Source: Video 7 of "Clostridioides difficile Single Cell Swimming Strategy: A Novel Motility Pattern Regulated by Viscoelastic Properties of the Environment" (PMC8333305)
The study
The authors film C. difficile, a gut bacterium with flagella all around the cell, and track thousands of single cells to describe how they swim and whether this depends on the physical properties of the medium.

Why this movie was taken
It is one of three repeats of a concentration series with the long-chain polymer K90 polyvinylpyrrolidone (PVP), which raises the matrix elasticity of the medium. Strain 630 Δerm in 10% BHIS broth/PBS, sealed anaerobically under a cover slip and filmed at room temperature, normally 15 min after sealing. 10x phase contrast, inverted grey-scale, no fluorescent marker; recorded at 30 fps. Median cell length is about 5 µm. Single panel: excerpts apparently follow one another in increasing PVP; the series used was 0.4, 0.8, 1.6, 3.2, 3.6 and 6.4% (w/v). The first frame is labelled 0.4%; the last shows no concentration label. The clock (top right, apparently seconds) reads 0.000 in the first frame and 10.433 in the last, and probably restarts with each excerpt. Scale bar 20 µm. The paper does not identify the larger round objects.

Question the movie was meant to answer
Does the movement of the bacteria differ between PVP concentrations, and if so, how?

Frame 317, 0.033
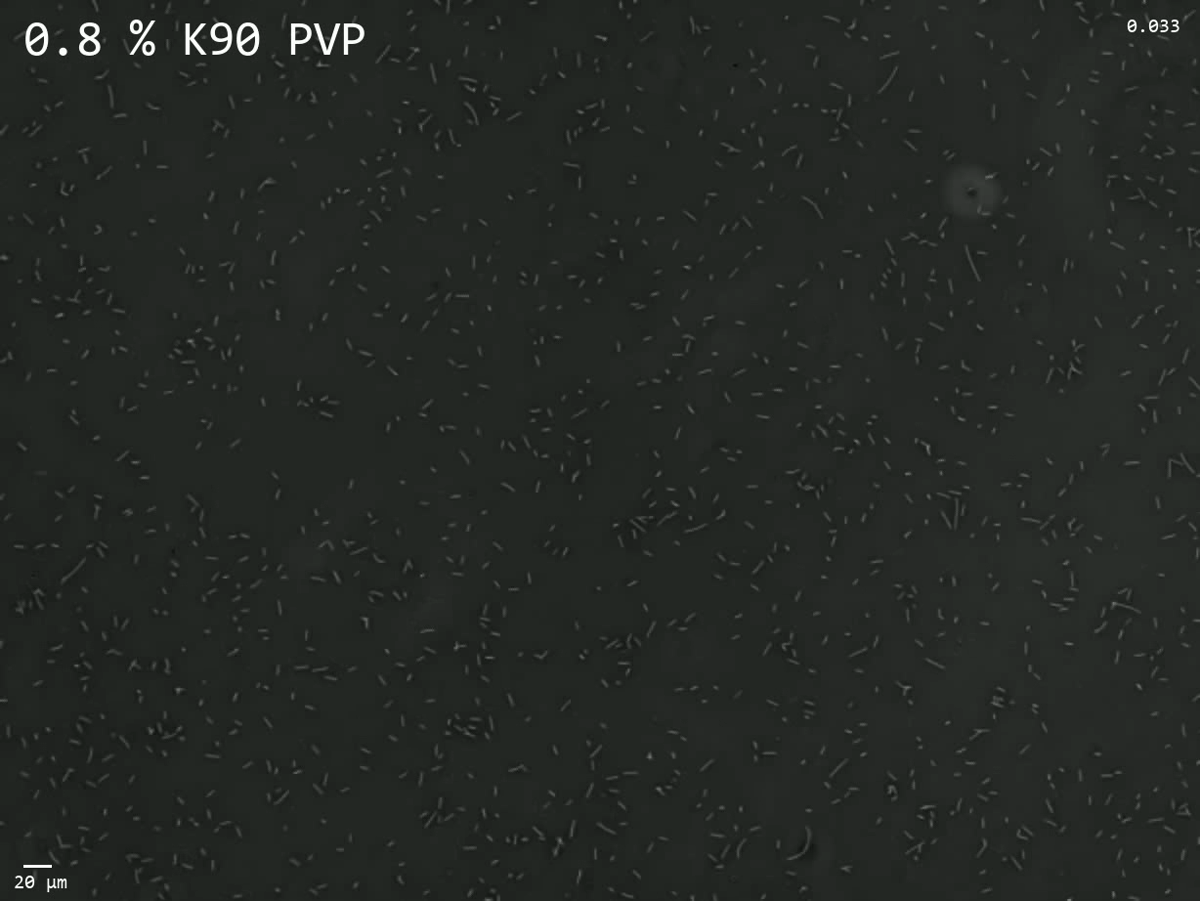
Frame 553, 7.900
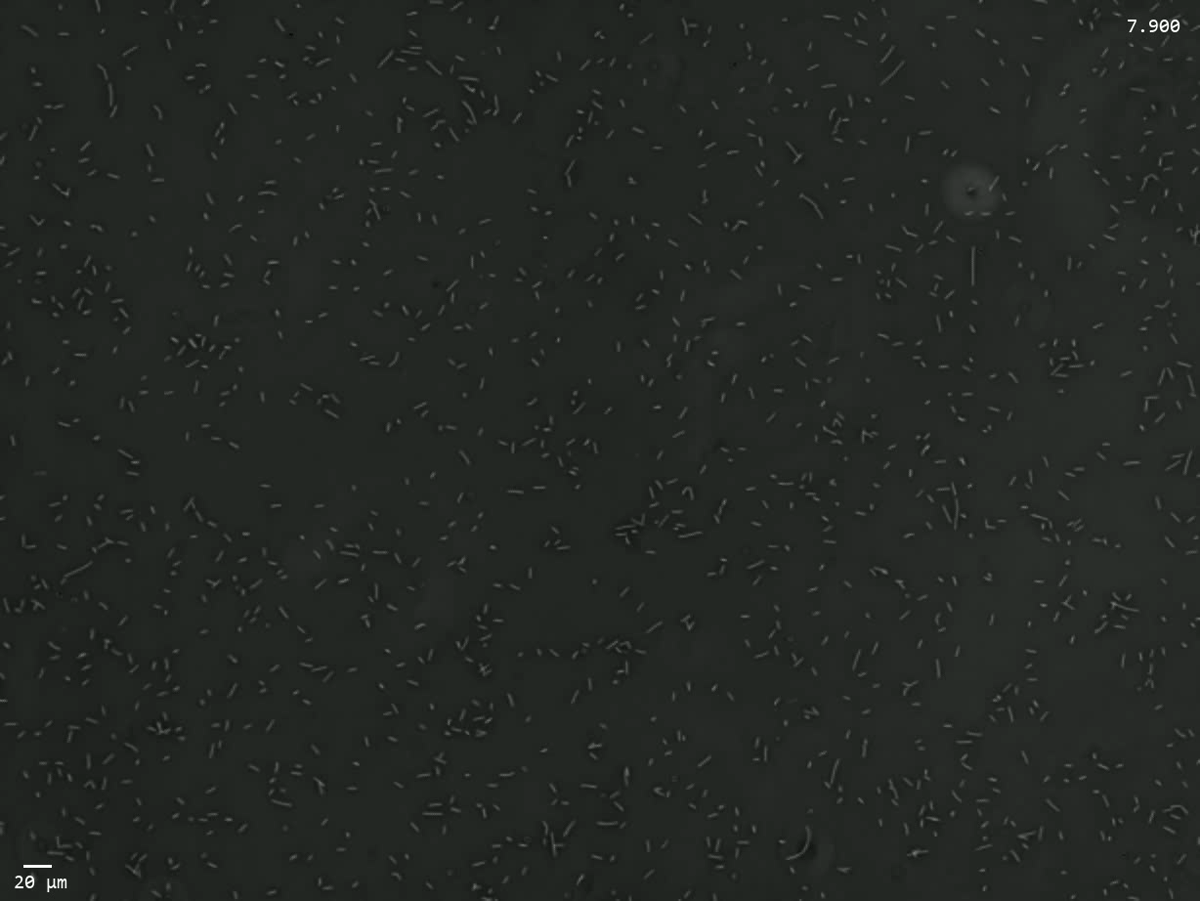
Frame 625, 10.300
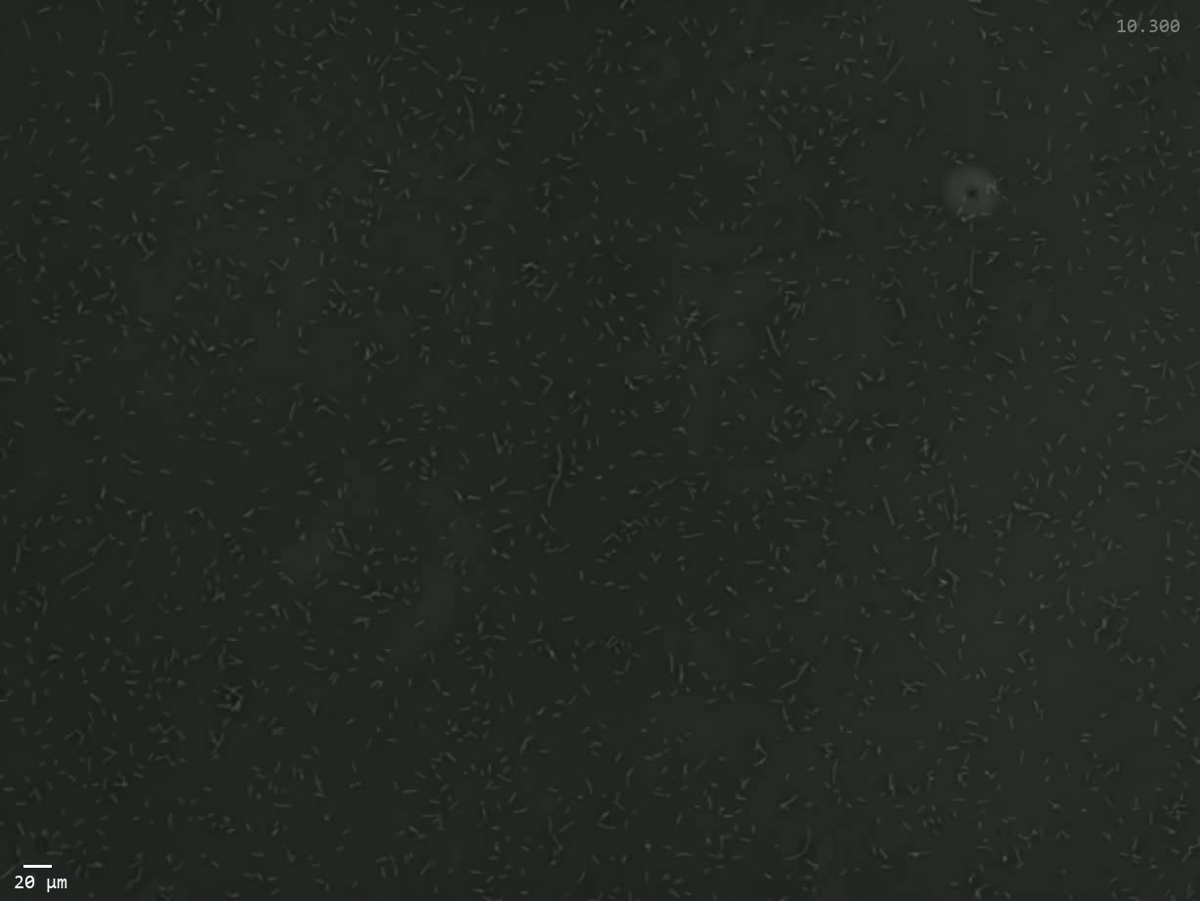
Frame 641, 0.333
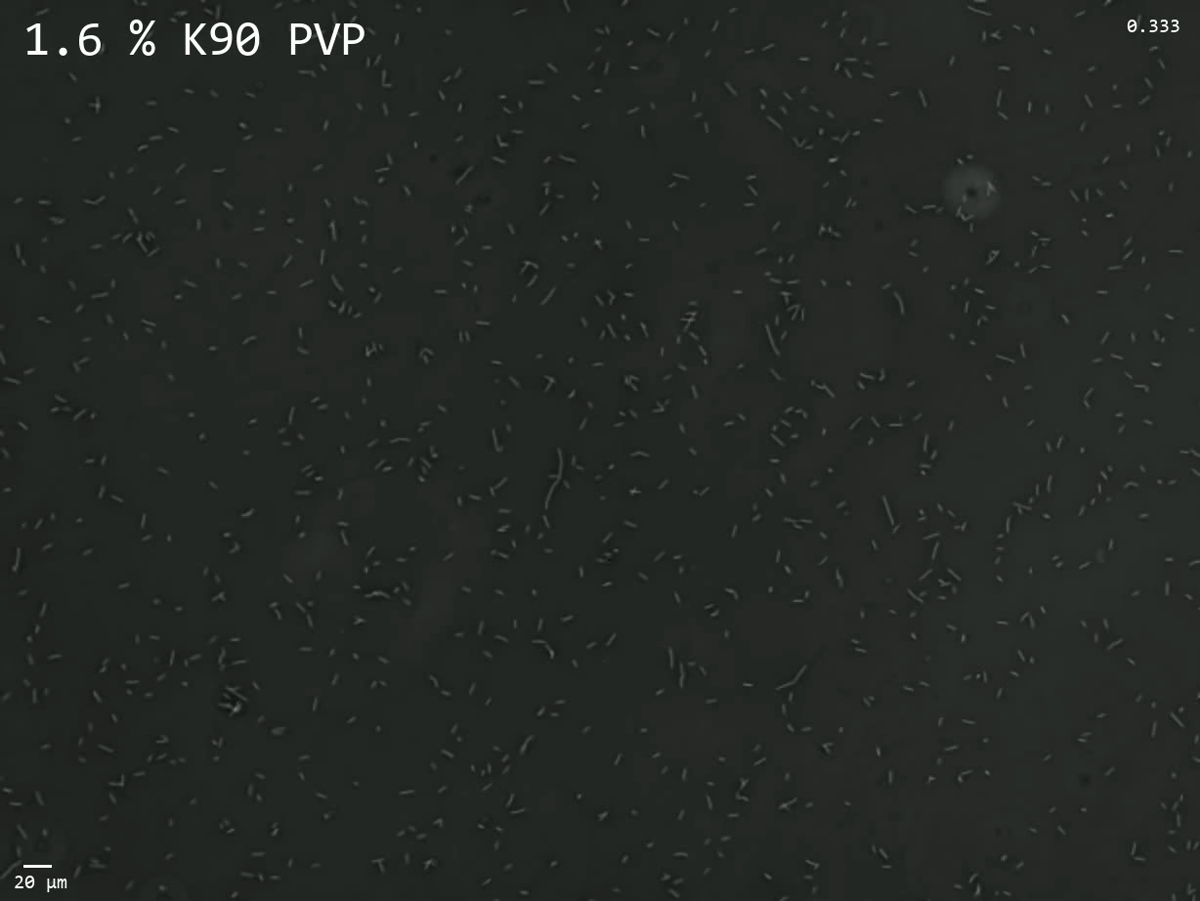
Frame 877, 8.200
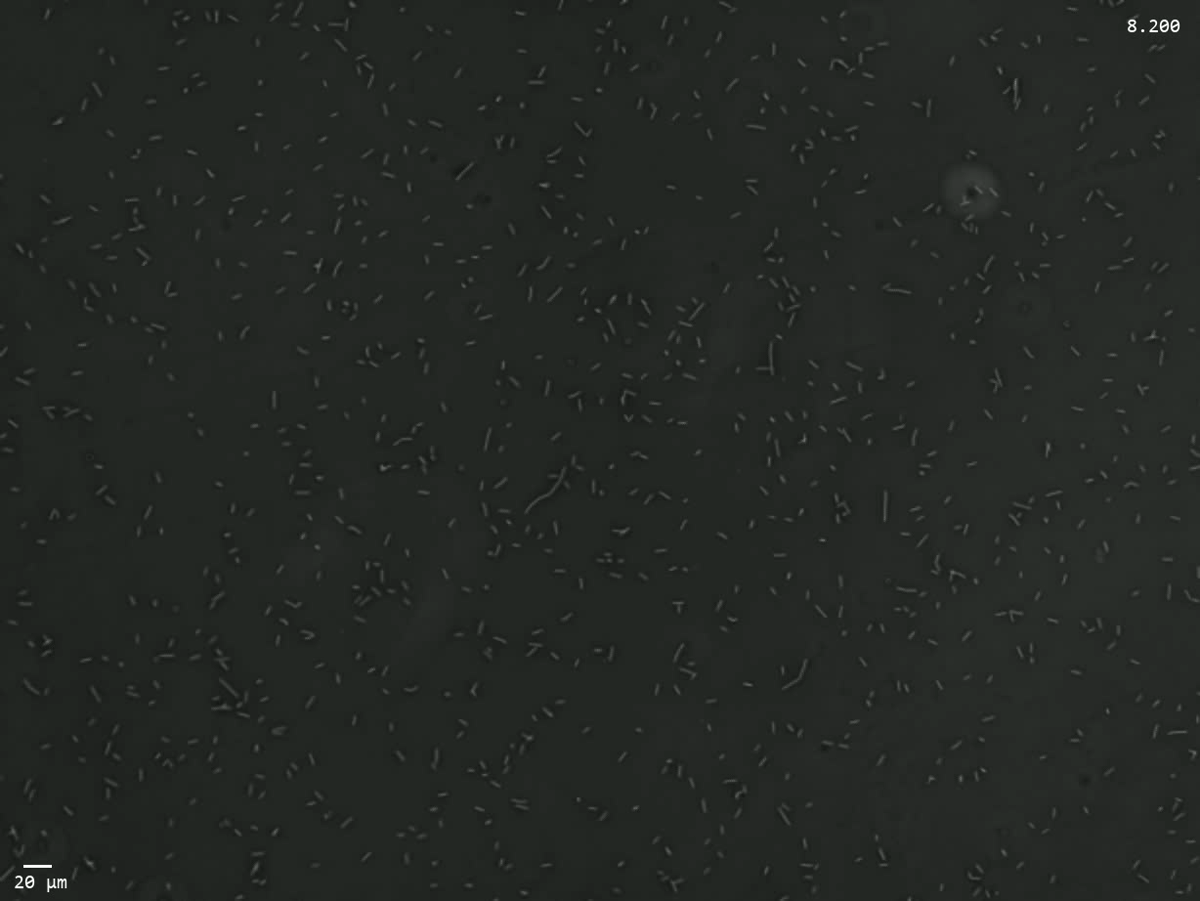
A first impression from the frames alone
Polymer appears to lengthen the time between reversals while speed along the axis barely changes. Seen: axial speed is about 7 µm/s at 0.8%, 7 to 8 at 1.6% and 9 to 10 at 3.2%. The usual leg goes from about 1.5 µm in half a second, to 5 µm in over a second, to runs with far less than one reversal in half a minute. Reversal timing therefore changes by more than tenfold while speed changes by less than half. Inference: the medium acts on switching or on bundle stability more than on thrust. One possibility is load sensing, in which higher viscous torque on the motor changes its switching bias or its stator number. Another is that entangled chains hold the bundle at one end. This goes beyond 'cells swim better in polymer'. Each dose is a separate sample.

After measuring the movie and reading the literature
Polymer makes reversals rarer, speed rises less
In three out of three dose series, moving C. difficile cells reversed direction about fifteen times less often in 3.2% than in 0.8% polymer while swimming at most moderately faster, an effect the source paper already reports in words; what causes it was not tested.

The cause of this effect was not tested, and cannot be from these movies: there is no viscosity-matched thickener, no mutant and no view of the flagella. I also had only every fourth frame, and Supplementary Figures 1, 2 and 4, which show this experiment, were not viewed as images (legends and table were read).

C. difficile has flagella all over its body and shuttles back and forth. The first reader said PVP lengthens the time between reversals far more than it changes speed. That is in the pixels. In the main movie moving cells reversed 1.43 times per second at 0.8% (592 cells), 0.54 at 1.6% (398) and 0.093 at 3.2% (642), a fifteenfold fall. Mid-leg speed rose from 5.6 to 9.0 µm/s and peak leg speed from 10.9 to 14.4. A looser selection gives eightfold. Immobile cells gave no false reversals and injected ones were recovered.

It repeats in 3 of 3 PVP series, without overlap between 0.8, 1.6 and 3.2%, and in one mucin series. Several results qualify it. Legs at 0.8% are 3.3 µm, not 1.5. At half the sampling, 37% of the 3.2% reversals vanish, so some are brief back-steps or jitter; the fall would then be larger, but its size is uncertain. No reversal was seen in 58% of 172 long tracks at 3.2%, 50% of 137 in Movie 5, but only 12% of 48 in Movie 6. At 3.6% the main movie shows no further fall. At 0.8% interval does follow speed.

That reversal rate changes more than speed is seen. That the motor switch is slowed is inferred; bundle stability would look the same. The paper's glycerol test favours elasticity, but probably did not match viscosity, and E. coli follows viscosity. Motor adaptation to load speaks against simple load sensing.

The main claim is the source paper's own: fewer turnarounds, and a strong reduction of switching frequency. What remains are the rates per dose and one timing feature. In 4 of 4 excerpts at 1.6-1.8% PVP reversal is rare for half a second and then likely; random switching put through the detector does not give this. In 8 of 8 analysable excerpts at 3.2% and above no dead time is seen, but brief back-steps could hide one. Dead times are known in Vibrio. Whether polymer removes a timer needs full-rate tracking over minutes.

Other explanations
1) Polymer stabilises the bundle, motors unchanged. For: peritrichous flagella, stops without reorientation, brief back-steps at high dose. Against: nothing measured here. About 40%; untested.
2) Elasticity rather than viscosity. For: glycerol up to 25% did not lengthen runs. Against: 25% glycerol is only about twice as viscous as water (established knowledge), K90 PVP solutions reached more than 50x water; in tethered E. coli run and tumble times follow viscosity. Untested; open.
3) Tracking or sampling artefact as the whole effect. For: high-dose rates are sensitive to sampling. Against: that error makes the fall smaller, not larger; still, straight and injected controls. Under 3%.
4) Slide-to-slide variation. For: one slide per dose; about 2x spread at one dose; 3.2 and 3.6% overlap. Against: 13.5-15x in 3 of 3 series, plus mucin. Under 3%.
5) Surface tethering at low dose. For: low-dose cells stay near one spot. Against: weak; the cavity-slide check was with PVP. About 5%; untested.
6) Selection of movers. For: filter excludes slow and jumping tracks. Against: looser selection gives 8x, 9x, 9x. It changes the size, not the presence.

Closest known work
Nearest: PMC8333305 (opened), the source paper; same effect and same inference in words. Left over: rates per dose and the timing of reversals.
PMC4938119 (opened, passages): E. coli in CMC, run time 0.95 to 3.5 s, speed 8.3 to 12.4 µm/s, suppression attributed to viscosity. Same pattern; different organism, tumbles, smaller effect.
PMC4640873 (opened, first part): Vibrio alginolyticus reversal intervals peaked with several hundred ms of inhibition. Same kind of dead time; polar flagellum, no polymer dose.
PMC8478464 (opened, passages): V. cholerae turning frequency unchanged in 1.2% mucin; peaked run durations; no turning analysis in PVP. Against a general rule across bacteria.
PMC8440544 (opened, passages): load inhibits E. coli motor switching, then it adapts in minutes. That adaptation speaks against load as a lasting cause after 15 min, unless C. difficile differs.
PMC10098170 (opened, passages): same group, nutrients in 3.6% PVP.
PMC7522084 (abstract only): peritrichous E. coli swimming forward and backward.

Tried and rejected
First tracker timed out. 'Reversal after a fixed distance', suggested by equal leg lengths across replicates at 1.6% (5.8-6.5 µm), was not supported: at 1.6% interval does not fall as 1/speed (slopes -0.11, -0.17, -0.13), although at 0.8% it does (-0.65, -0.64, -1.02), which I cannot separate from hysteresis and undersampling. The claim that low-sampling error is negligible was dropped: it holds at main 0.8 and 1.6% only. 'Memoryless at high dose' was dropped (negative interval correlations). 6.4% in the main movie has no movers. Movie 6 looks like the data of Figure 1 (6.4% fully motile) although the caption assigns Movie 5; labels may be swapped, not pursued.

